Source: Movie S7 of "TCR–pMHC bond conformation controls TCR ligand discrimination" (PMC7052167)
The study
The authors ask how the T cell receptor (TCR) of live primary mouse CD4+ T cells (5C.C7 TCR transgenic) tells closely related peptides apart, using FRET, micropipette adhesion assays and calcium imaging.

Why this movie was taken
It is the single-cell calcium assay. Two micropipettes hold one T cell, loaded with the calcium indicator Fluo-4 (the fluorescent cell, on the right), and one CH27 B-lymphoma cell used as antigen-presenting cell (left, unlabelled), and bring them into contact at 37 °C. Four columns, by peptide on the CH27 cell: K5 (classed as super agonist), MCC (agonist), 102S (weak agonist) and Control (apparently the null peptide). Rows: DIC, Fluorescence (Fluo-4 in pseudocolour, presumably cold to hot for low to high; no colour bar), Combined. Each column has its own clock (min:s), from about -01:10 to about 05:55; zero is presumably contact. About 1 s per frame. Scale bars 5 µm.

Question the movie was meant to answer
Does T-cell calcium change around contact with the CH27 cell, and how do timing and size compare among the four peptides?

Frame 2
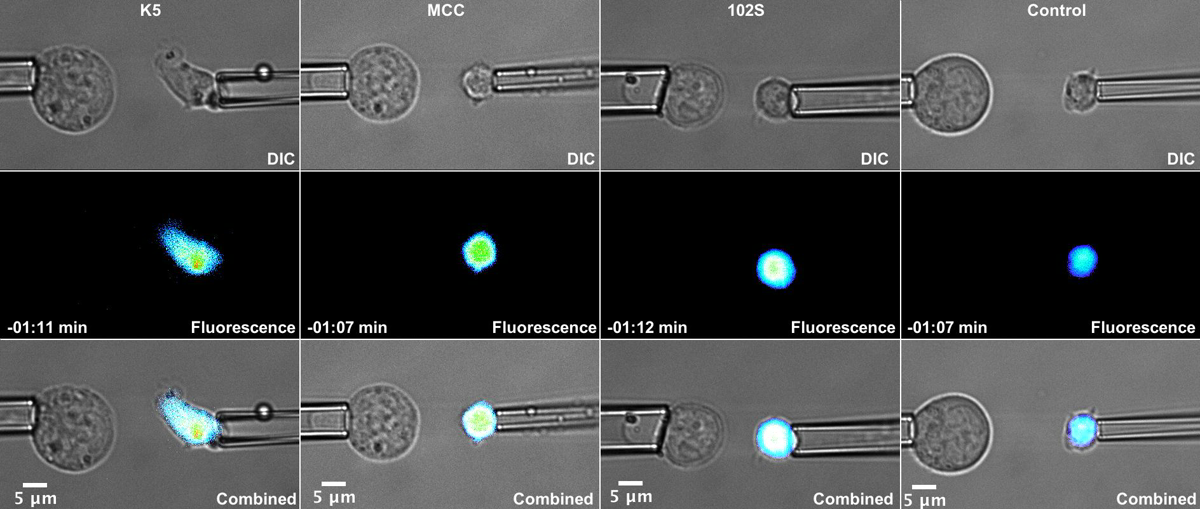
Each pair brings together a primary CD4+ T cell, carrying the 5C.C7 TCR, and a much larger CH27 B cell that displays peptide on MHC class II. In T cells generally, TCR binding to a suitable peptide–MHC leads Lck to phosphorylate the CD3 chains and ZAP-70 to be recruited. PLCγ1 then makes IP3, which empties the ER calcium store; STIM1 senses the loss and opens Orai1 channels, sustaining the rise that drives NFAT and gene activation. Fluo-4 reports the cytosolic calcium at the end of this chain, so the experiment asks how the peptide alters its timing and size.

All four T cells are still at pre-contact baseline, about 70 seconds before time zero, each separated from its CH27 cell by a clear gap, so their signal cannot yet reflect recognition of that cell. The K5 T cell is elongated, with a narrow protrusion at its free end, suggesting a polarised, motile cell; the other three are compact and rounded. Fluo-4 signal already differs, lowest in the control cell, with a local maximum in the wide rear of the K5 cell. As a single-wavelength dye, Fluo-4 also varies with loading and cell thickness, so each cell must be judged against its own baseline.

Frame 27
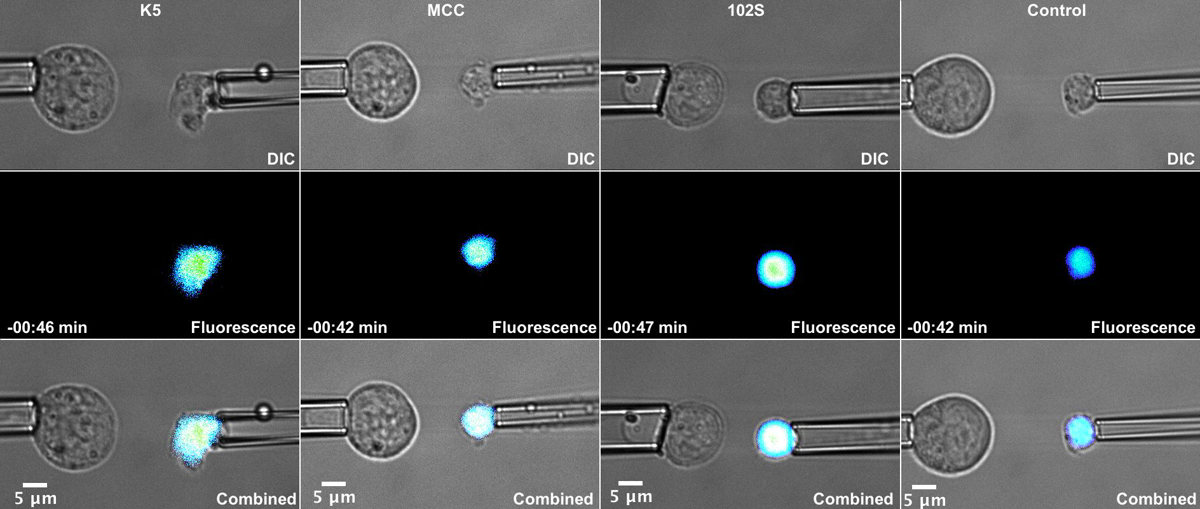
The K5 T cell repolarises while still free of its CH27 cell. Over about 25 seconds it draws in its long protrusion and pushes a new one out from the opposite flank; both extensions coexist briefly before the cell body, with its Fluo-4, shifts toward the new one. This supports the earlier reading of a motile cell. In T cells generally, such switches combine actin assembly at the new front with myosin-driven retraction elsewhere, and need no antigen. The K5 cell's local Fluo-4 maximum fades as its cytoplasm redistributes, so it may have reflected cell thickness as much as local calcium.

The MCC T cell puts out small protrusions, and its Fluo-4 falls gradually, probably because resting calcium is settling, although a change in shape or focus could contribute. Bleaching alone is less likely, since the 102S cell stays nearly steady. The control cell remains low. No pair has touched, so the MCC cell's later response should be judged against this lower, drifting baseline.

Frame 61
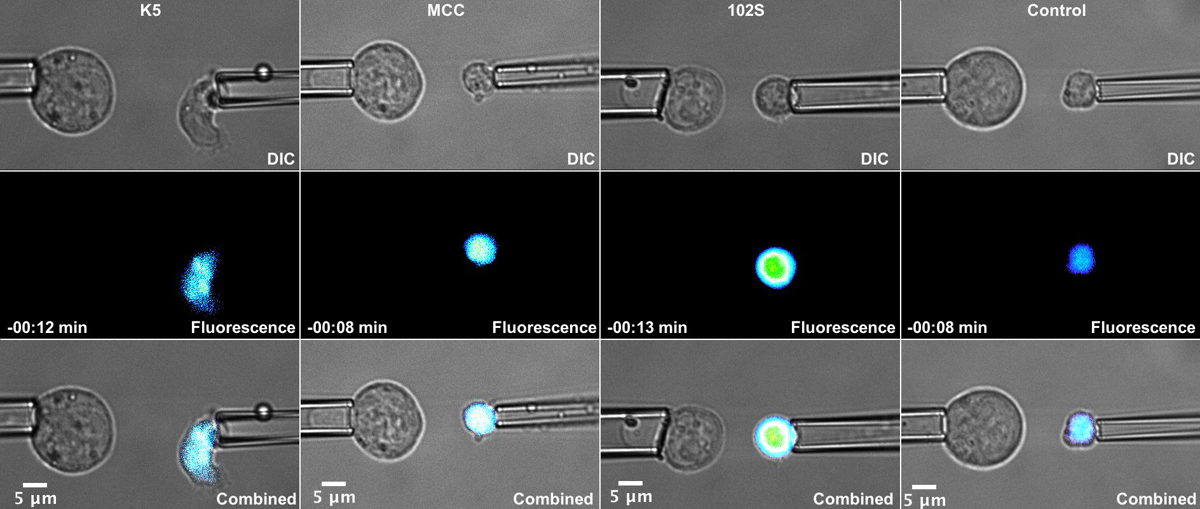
The T cells are still unstimulated by their CH27 partners, yet their calcium signals are not flat. The K5 cell keeps crawling around the pipette tip that holds it: its new front extends into a curved, thin process and the body stretches into a crescent. Its Fluo-4 rises slightly, peaks about 35 seconds before time zero, then dims over the next 20 seconds or so as the cell thins. A shorter light path through the flattened cell probably explains much of this drop, though a real fall in calcium is possible.

The 102S cell stays round while its central Fluo-4 climbs from about 28 to 14 seconds before its zero. With little shape change, this may be a modest spontaneous calcium rise, although focus could contribute. The MCC cell dips, brightens, then dims again, so its earlier decline looks more like fluctuation than steady settling. The control cell stays low. A peptide response must therefore exceed this antigen-independent drift; the 102S cell is now on an elevated baseline.

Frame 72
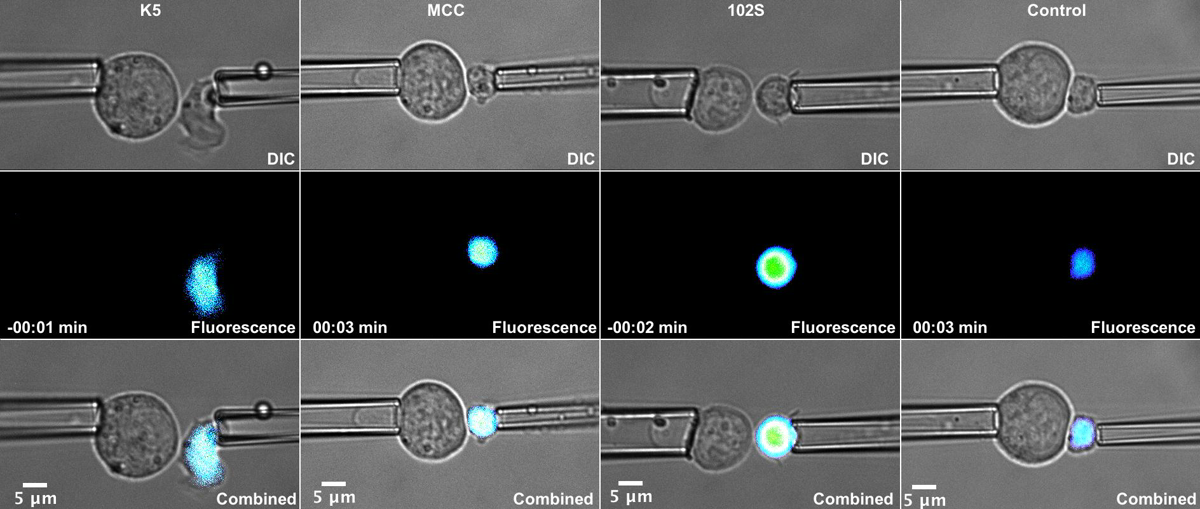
The first T cells now meet their antigen-presenting partners, but none shows a calcium response yet. As the pipettes bring the cells together, the MCC and control T cells touch their CH27 cells at about clock zero, supporting the reading of zero as contact. The K5 and 102S cells are almost touching, a second or two before their own zero.

Three seconds into contact, Fluo-4 in the MCC cell remains within its earlier fluctuations. TCRs may already be sampling peptide–MHC, but binding cannot be seen here. In other T-cell experiments, the steps from receptor engagement through PLCγ1 to calcium release take at least several seconds, so this silence says nothing yet about peptide strength. The control cell deforms against its partner and stays low, so the initial push alone causes no immediate calcium rise.

The 102S cell's earlier rise has levelled off, leaving an elevated plateau just before contact. The K5 cell stays crescent-shaped and keeps reshaping its free end, with no clear change in Fluo-4.

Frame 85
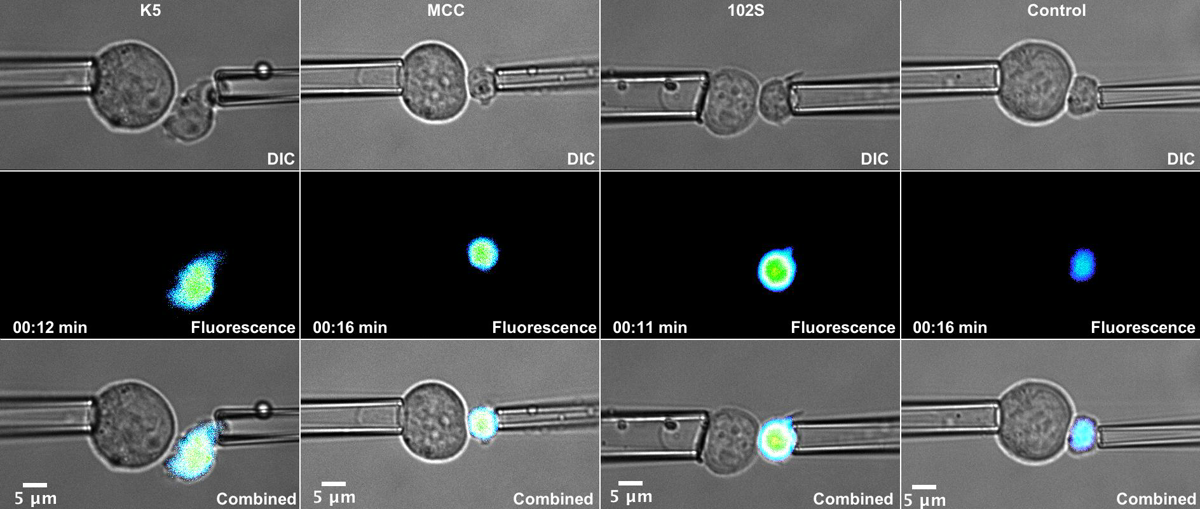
The K5 T cell begins what is probably its first antigen-driven calcium rise. After about five quiet seconds, its Fluo-4 climbs from roughly 6 to 12 seconds after zero, strongest in the thick cell body. Over the same seconds the cell rounds out of its crescent and shifts its body against the CH27 cell, leaving a thin tail at the pipette. Thickening would itself brighten the dye, so shape may account for part of the gain. A delay of several seconds does fit the time TCR signalling needs to reach PLCγ1 and release ER calcium through IP3.

The MCC cell brightens more modestly by 16 seconds. It keeps its shape, but the rise is not yet clearly beyond its earlier fluctuations. The 102S cell, now touching its partner, lengthens a thin spike beside its pipette. The spike first appeared several seconds before contact, so antigen on this CH27 cell did not trigger it. The cell's Fluo-4 rises at most slightly above its high baseline. The control cell stays low after 16 seconds of contact, further evidence that touch alone does not raise calcium.

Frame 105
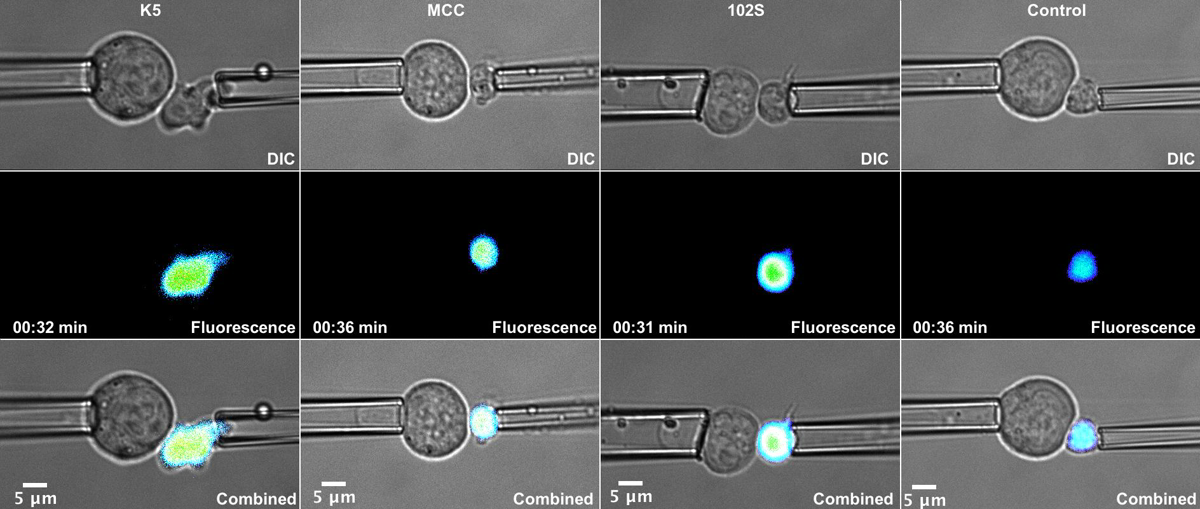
The K5 T cell's calcium keeps climbing to a first peak about 25 seconds after zero, then gives back about half of that further gain by 32 seconds, staying above its level at 12. The cell body changes outline only modestly during the steepest gain, so thickening explains less of it than before, strengthening the case for a real calcium rise. Its contact with the CH27 cell also becomes broader over these seconds. Such a peak would fit IP3-driven store release, but store release and Orai1 entry cannot be separated here. The cell also pushes out thin, ruffled lobes away from the pipette, dim in Fluo-4 probably because they hold little cytoplasm; it stays motile rather than rounding up.

The MCC cell rises more clearly, in two peaks near 22 and 30 seconds, but falls below its 16-second level by 36. This may be a brief first response, although its pre-contact fluctuations still make that uncertain.

The 102S cell dims slightly between about 18 and 26 seconds, while its thin spike stays out, and shows no response by 31. The control cell remains low.

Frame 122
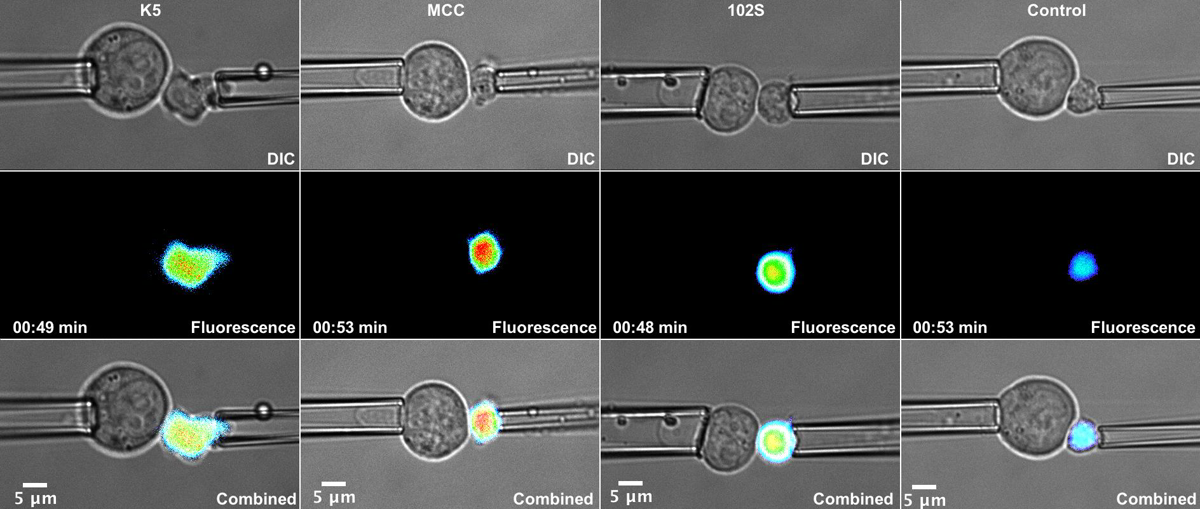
The MCC T cell launches its first unmistakable calcium response. Its Fluo-4 bottoms out about 39 seconds after zero, climbs steeply within roughly five seconds, then rises more slowly to its highest level so far by 53 seconds. The cell barely changes outline, so a real rise in cytosolic calcium is the best explanation. Such a jump probably reflects IP3-driven store release, with Orai1 entry possibly joining in; the small bump before it could have been a weak prelude.

The K5 cell's calcium instead dips until about 40 seconds, below its 12-second level, and climbs past its 32-second level by 49. Its signal is therefore fluctuating rather than holding a plateau, perhaps as calcium pumps compete with renewed release or entry, though the cell's continued reshaping contributes some uncertainty.

The 102S cell brightens at its centre from about 34 seconds to a small peak near 48, slightly above its pre-contact plateau, while withdrawing most of its spike. This could be a weak prelude like MCC's bump, but returning cytoplasm or its own earlier drift could also produce so small a rise. The control cell stays low.

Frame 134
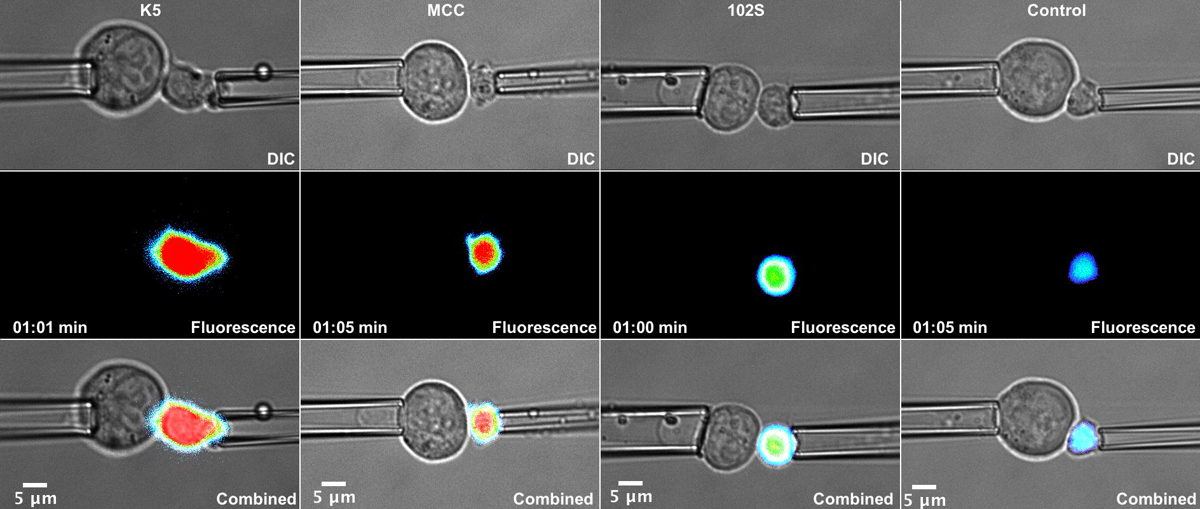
The K5 T cell now launches its main calcium surge. The climb that left its dip at about 40 seconds steepens sharply between about 48 and 53 seconds, first in the thick body near the CH27 cell, then more slowly toward the tail until most of the cell is at the top of the display, where further increase would be hidden. The cell also smooths its outline and swings into line with its partner, but that modest change cannot explain so fast a jump. Opening of Orai1 channels after store depletion probably adds to release here. The earlier K5 peak now looks like a weak prelude.

The MCC cell sustains its response, rising slightly further near 61 seconds and putting out a small protrusion on the CH27-facing side. Both cells left their dips at about 40 seconds, but MCC's steepest gain came about eight seconds before K5's, although K5's prelude started first. Timing in single cells therefore does not simply follow peptide strength.

The 102S cell loses its small brightening by about 58 seconds, so it was only transient, and returns to its raised baseline. The control cell stays low.

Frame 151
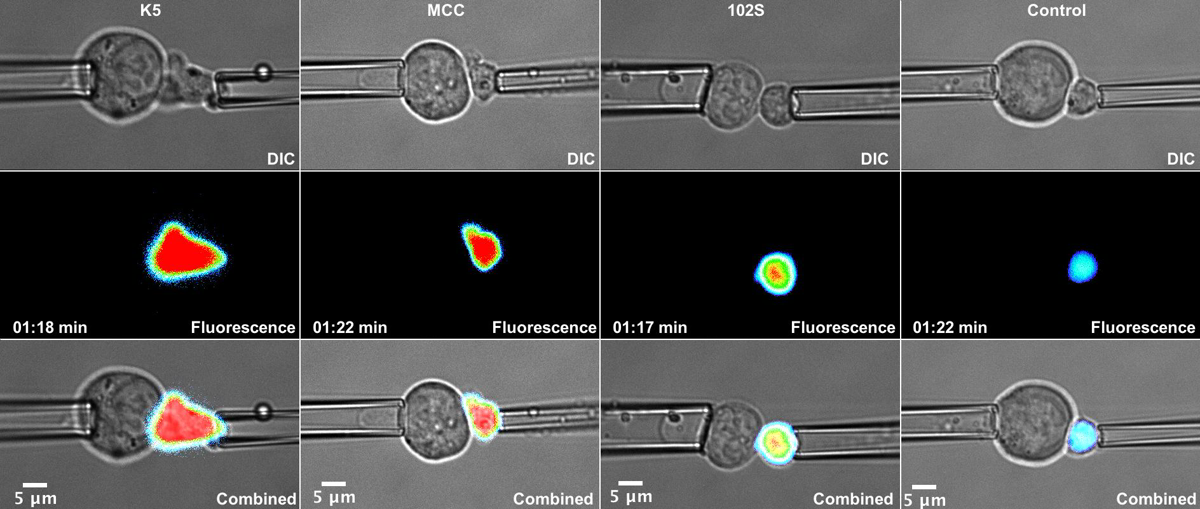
The 102S T cell begins its first sustained rise since contact, probably a response to the peptide. Its Fluo-4 stays level until about 69 seconds after zero, then climbs from the cell centre over the next eight seconds or so. The cell stays nearly round, so shape explains little of the gain. A later rise would fit a weak agonist. In AND TCR T cells on bilayers, T102S stays bound about 11 seconds against 44 for MCC, and short binding events rarely trigger the LAT assemblies that recruit PLCγ1 (PMC9718779). The high baseline and earlier fluctuations keep this provisional.

The K5 and MCC cells hold high calcium while spreading onto their partners. The K5 cell's contact widens from roughly 6 to 11 µm and it tapers to the pipette; the MCC cell brightens further by about 71 seconds and extends a lobe along the CH27 surface. This spreading follows each steep calcium rise by ten seconds or more. It probably reflects actin assembly driven by TCR signalling and could widen the contact for further engagement, sustaining Orai1 entry. Display saturation hides most further increase in both.

The control cell brightens slightly as it rounds, but remains low.

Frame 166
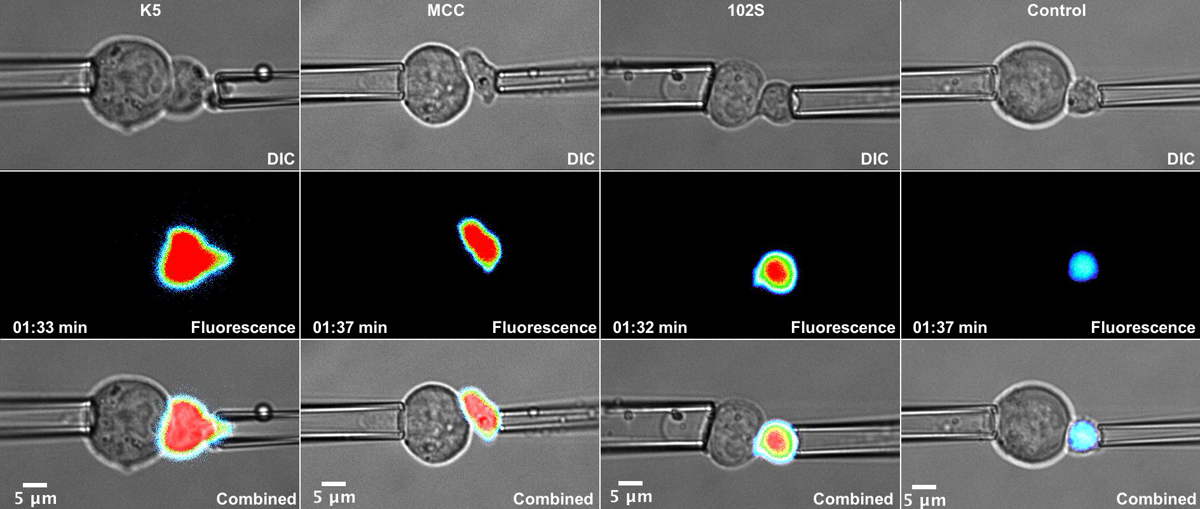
The 102S T cell's response strengthens and it starts to spread. Its saturated central zone appears small at about 79 seconds and widens to 92. The rise has now continued for over 20 seconds, beyond the cell's earlier fluctuations, so a response to the weak agonist is more likely, though its raised baseline still makes the true size uncertain. From about 84 seconds the cell also pushes a foot along the CH27 surface, widening the contact from about 6 to 8 µm while the body behind it stays round. As in the K5 and MCC cells, spreading follows the calcium rise, but here it is smaller and later.

The K5 and MCC cells sustain high calcium as they reshape around the contact. The K5 cell gathers its body into a rounder mass against its partner and narrows its tail at the pipette; the tail's lower Fluo-4 probably reflects thinness rather than local calcium loss. The MCC cell fills out its lobe and elongates along the CH27 surface, consistent with continued actin-driven spreading. Saturation prevents comparing their amplitudes. The control cell stays low after 97 seconds, so prolonged contact alone has not triggered a rise.

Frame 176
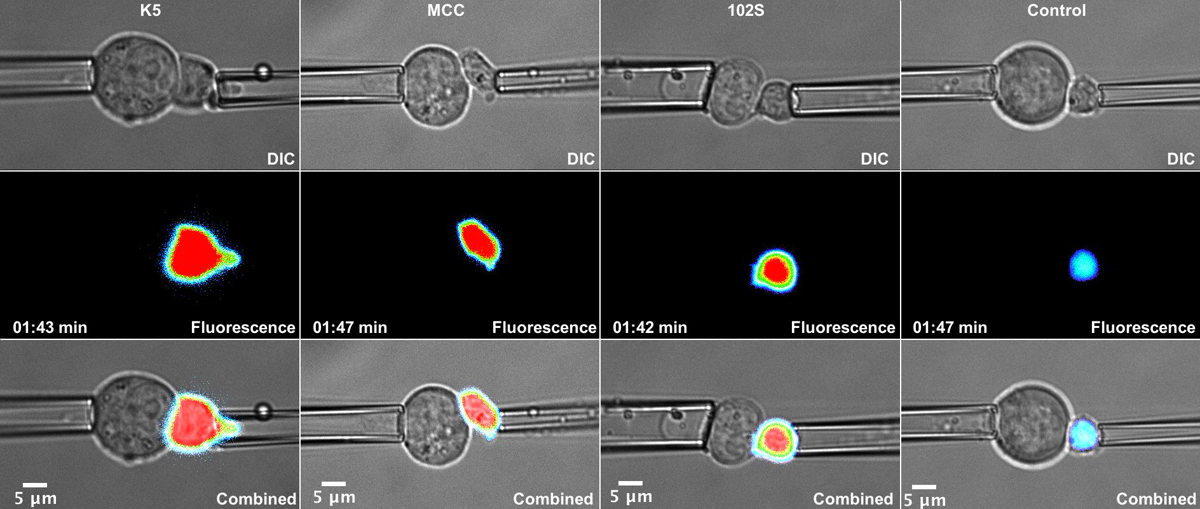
The 102S T cell keeps raising its calcium, the clearest change in signal over these ten seconds. Its saturated centre widens to about 102 seconds. The cell is now pear-shaped, with a foot held against the CH27 surface, but the body where the signal grows stays round, so thickening is an unlikely cause. The climb has now lasted over 30 seconds, much slower than the steep rises in K5 and MCC. Weak TCR signalling that lets IP3 and Orai1 entry build gradually could explain this, although one cell with a raised baseline cannot prove it.

The MCC cell shifts its contents into the lobe lying along the CH27 surface: the notch behind the lobe fills and the opposite end, near the pipette, narrows to a dimmer taper. This looks like polarisation along the contact, probably actin-driven at the lobe with myosin contraction behind. The K5 cell's tail lengthens inside the pipette, from about 3 to 5 µm, as the CH27 cell and the T-cell body both shift toward the pipette mouth. Suction and the partner's push probably drive this, not active migration. Both remain saturated. The control cell stays low.

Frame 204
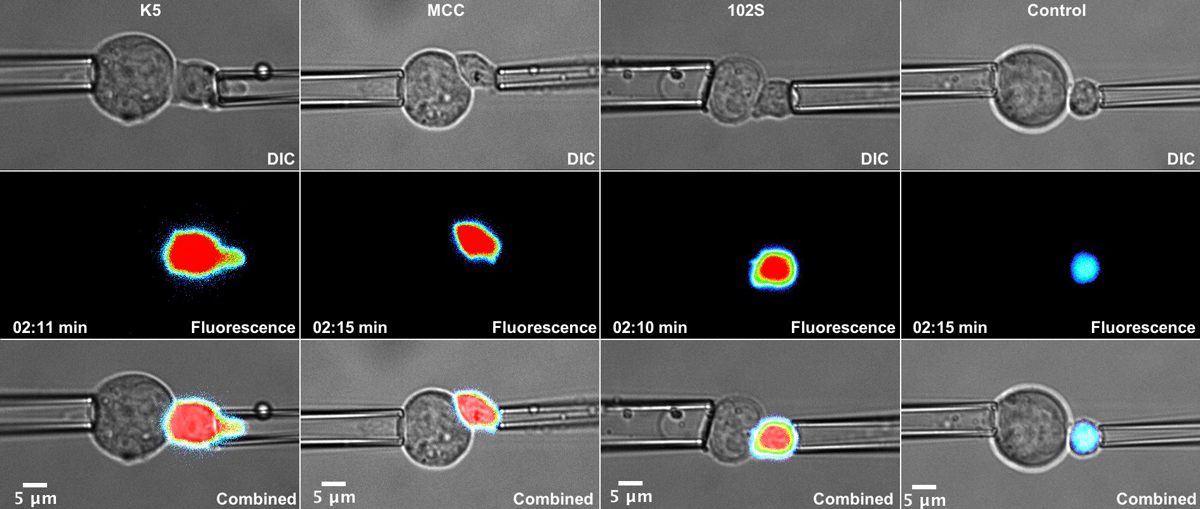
The 102S T cell's calcium signal falters before it climbs again. Its saturated centre shrinks by about 40% between 106 and 114 seconds, recovers by 120 and exceeds its earlier size by 130. At the low point the foot on the CH27 surface is thin and its link to the round body narrow; by 130 cytoplasm has refilled it, and the cell is squarer with a broad contact. The dip could be a brief fall in calcium or a loss of thickness; refilling of the foot suggests renewed actin-based spreading, which could engage more receptors.

The K5 cell draws in its shoulders beside the CH27 cell, and its tail in the pipette reaches about 6 µm. Brighter Fluo-4 fills the tail, probably because cytoplasm moves in under suction. The MCC cell shortens and thickens on the CH27 shoulder, as if consolidating its contact. Both bodies remain saturated, so calcium stays high more than a minute after their steep rises, fitting continued Orai1 entry better than a single store release. The control cell brightens modestly, with small peaks near 113 and 128 seconds, the largest change since contact but still weak; spontaneous fluctuation or focus is likelier than a response.

